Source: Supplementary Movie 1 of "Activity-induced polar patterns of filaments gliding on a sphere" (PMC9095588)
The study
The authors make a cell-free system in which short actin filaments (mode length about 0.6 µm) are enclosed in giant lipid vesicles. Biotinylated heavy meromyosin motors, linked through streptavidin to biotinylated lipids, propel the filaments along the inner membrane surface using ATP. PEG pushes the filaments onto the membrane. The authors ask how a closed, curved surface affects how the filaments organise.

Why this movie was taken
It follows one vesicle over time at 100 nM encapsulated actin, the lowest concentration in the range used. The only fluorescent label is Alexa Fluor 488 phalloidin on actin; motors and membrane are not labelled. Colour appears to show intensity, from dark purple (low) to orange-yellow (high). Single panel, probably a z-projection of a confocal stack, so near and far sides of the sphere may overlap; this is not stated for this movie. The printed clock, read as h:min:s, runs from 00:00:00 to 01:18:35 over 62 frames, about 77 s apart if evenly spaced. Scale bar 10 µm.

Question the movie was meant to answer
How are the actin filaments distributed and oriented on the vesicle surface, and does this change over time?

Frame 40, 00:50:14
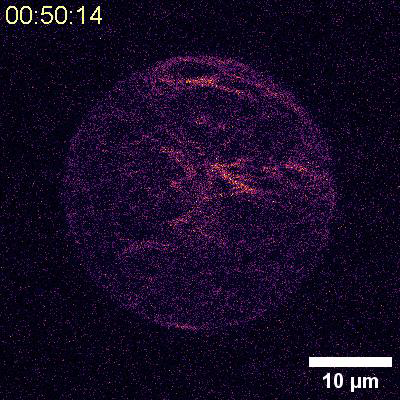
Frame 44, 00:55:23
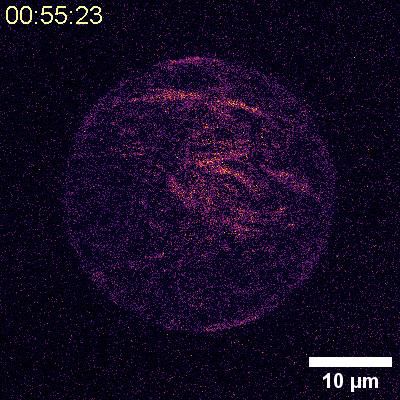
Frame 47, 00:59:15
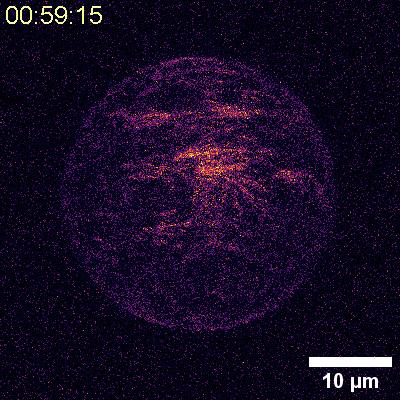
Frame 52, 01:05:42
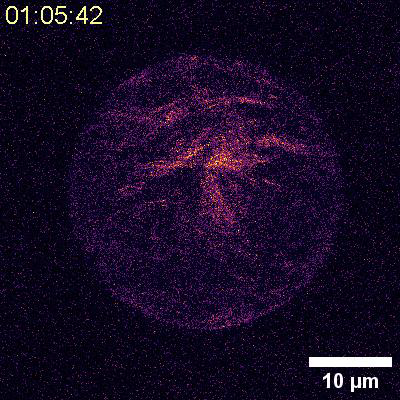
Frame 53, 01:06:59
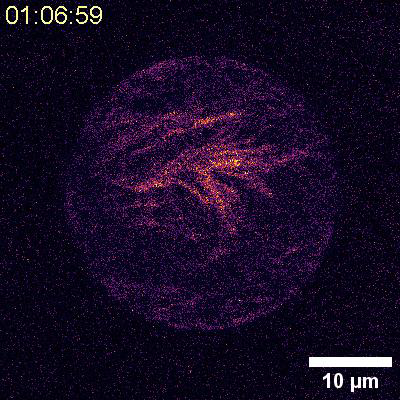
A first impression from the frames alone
A filament-poor patch opens behind the sideways-moving arc and becomes a sharply bounded empty cap. Seen: a small lens-shaped sparse patch lies between the upper rim and the inner arc at frames 39-40. It widens as the arc moves inward (frames 41-47). By frames 53-62 the whole upper cap is dark, with a distinct edge where the crowded upper streams begin. The notes follow the arc and the fading rim, but not the growing void. Inference: the arc may act as a collecting front, aligning and capturing filaments it meets and leaving bare membrane behind. The arc runs along its own length yet moves sideways, which does not fit a polar band whose filaments travel perpendicular to it. Alternatives are slow membrane or vesicle rotation bringing a bare region into view, or filaments leaving over the limb.

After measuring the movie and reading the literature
Dark vesicle cap is probably ordinary sparse membrane
In one vesicle a dark gap opens as an actin stream moves away from the upper edge, but the membrane it crossed darkened no more than the untouched lower side, so there is no sign that the stream swept it clean.

The decisive tests, separate z-planes and membrane-bound markers, cannot be run on this projection. The claim rests on one arc in one vesicle.

Short actin filaments glide on the inside of a lipid vesicle and gather into streams. The first reader saw a gap open behind an arc that leaves the upper rim, then a dark upper cap, and suggested that the arc sweeps filaments up as it moves.

The picture is right. A bright line separates from the rim band at about frame 32 and moves inward from 21° to 53° by frame 47, about 7 nm/s. The rim fades, and by frames 58-62 a clear edge separates a dark cap from crowded streams. Bleaching does not explain it: total signal rises by 18%.

The sweeping reading gains no clear support. Membrane that the arc crossed did darken, by 15, 13, 11 and 1% in four overlapping windows, two of them beyond the bootstrap interval. But the mirror zone of the lower cap, which this arc did not cross, darkened by 23-27% in the same windows. The late upper cap is no darker than the lower cap. The large loss is in the rim zone, from about 44 to 18, and that is where the arc came from. The dark cap is best read as ordinary sparse membrane exposed when a stream leaves.

Other measurements point the other way. The arc brightened by about 30% before fading, and the strip behind it was darker than the strip ahead from frame 42, though the strip ahead then contained the central streams. The mirror zone may itself have fed those streams, so it is an imperfect control.

Why the arc moves sideways is untested. Its drift is far below the published stream speed and in the published jammed range. Rigid rotation at the arc's rate was not seen, but the test is weak, the central mass drifts slowly in a compatible sense, and the authors name vesicle rotation as a confound.

No opening gap of this kind was seen in 4 other movies sampled. Movie 2 has a thin arc drifting sideways, but towards the rim. Sharply bounded dark regions beside streams are common there.

The nearest opened paper is the source: it states that filaments separate in space into patterns that cover part of the surface, and its maps show the dark remainder. Only the description of this one gap is new.

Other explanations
1. Collecting front that strips membrane: about 12%. For: crossed zone down 11-15% in 3 of 4 windows, arc excess up about 30% for a time, strip behind darker than ahead from frame 42. Against: the mirror zone fell more; no fall at 40-48°; arc excess lost again. Cap loss (151 to 64 thousand g.l. in projection) is under a third of the middle plus arc-zone gain (585 to 862), so the cap cannot be the main source, but projected signal is not conserved.
2. Rotation of the vesicle or membrane bringing sparse membrane into view: about 15% as sole cause, perhaps 35% as contributor. For: the authors say slow motion is hard to separate from GUV fluctuations or rotations; the central mass drifts upward from 87.0° to 82.5° over the windows starting at frames 32 and 44, the sense expected on the opposite hemisphere, though about a fifth of the arc's turn. Against: at x=200 the blocks at y 120-210 moved 0 to -6 px and at y 245 +1 px (correlation 0.20-0.51), against 4-5 px with correlation above 0.95 for simulated 2.1°/frame rotation. Low correlation makes this weak, and the simulation did not include opposite motion of two overlapping hemispheres.
3. Focus, bleaching or display: about 3%; total signal rises and background is near constant.
4. Residual rim filaments leaving to the hidden side: possible, not separable in projection.

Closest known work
PMC9095588 (source, opened) is nearest: same system, streams separated by sparse surface, merging and jamming speeds, off-geodesic circulation ascribed to lateral steric interaction. Left as new: only the description of one gap behind one sideways-moving arc; no new mechanism is shown.
PMC8668962 (opened, passages): simulated active filaments in a deformable vesicle form bands, rings and caps; different boundary and no swept void in the passages read.
PMC11129142 and PMC4563374 (not opened, abstract openings only): nematic bands on patterned surfaces; agents swarming on a sphere.
The planar forerunner (source ref. 17, Sciortino and Bausch, PNAS 2021) was searched for and not found, so not tested.

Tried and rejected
Needed but not available: density on separate z-planes, membrane-bound markers, filament polarity. Not run: non-overlapping zones with block bootstrap, and injection of a known depletion to set the detection limit; the call limit was nearly reached. The same profile does detect the rim fall (44 to 18) and the arc. Block matching: recovers simulated rotation, but real texture decorrelates at 77 s/frame. Projected budget does not close. Arc mass rises then falls. Circle fits in Movie 2 failed and the disk template remains jittery. Profiles of other movies in a check used poor circles and were not used for numbers. My first draft called Movie 2 a repeat and the crossed zone unchanged; both were too strong and are narrowed here.

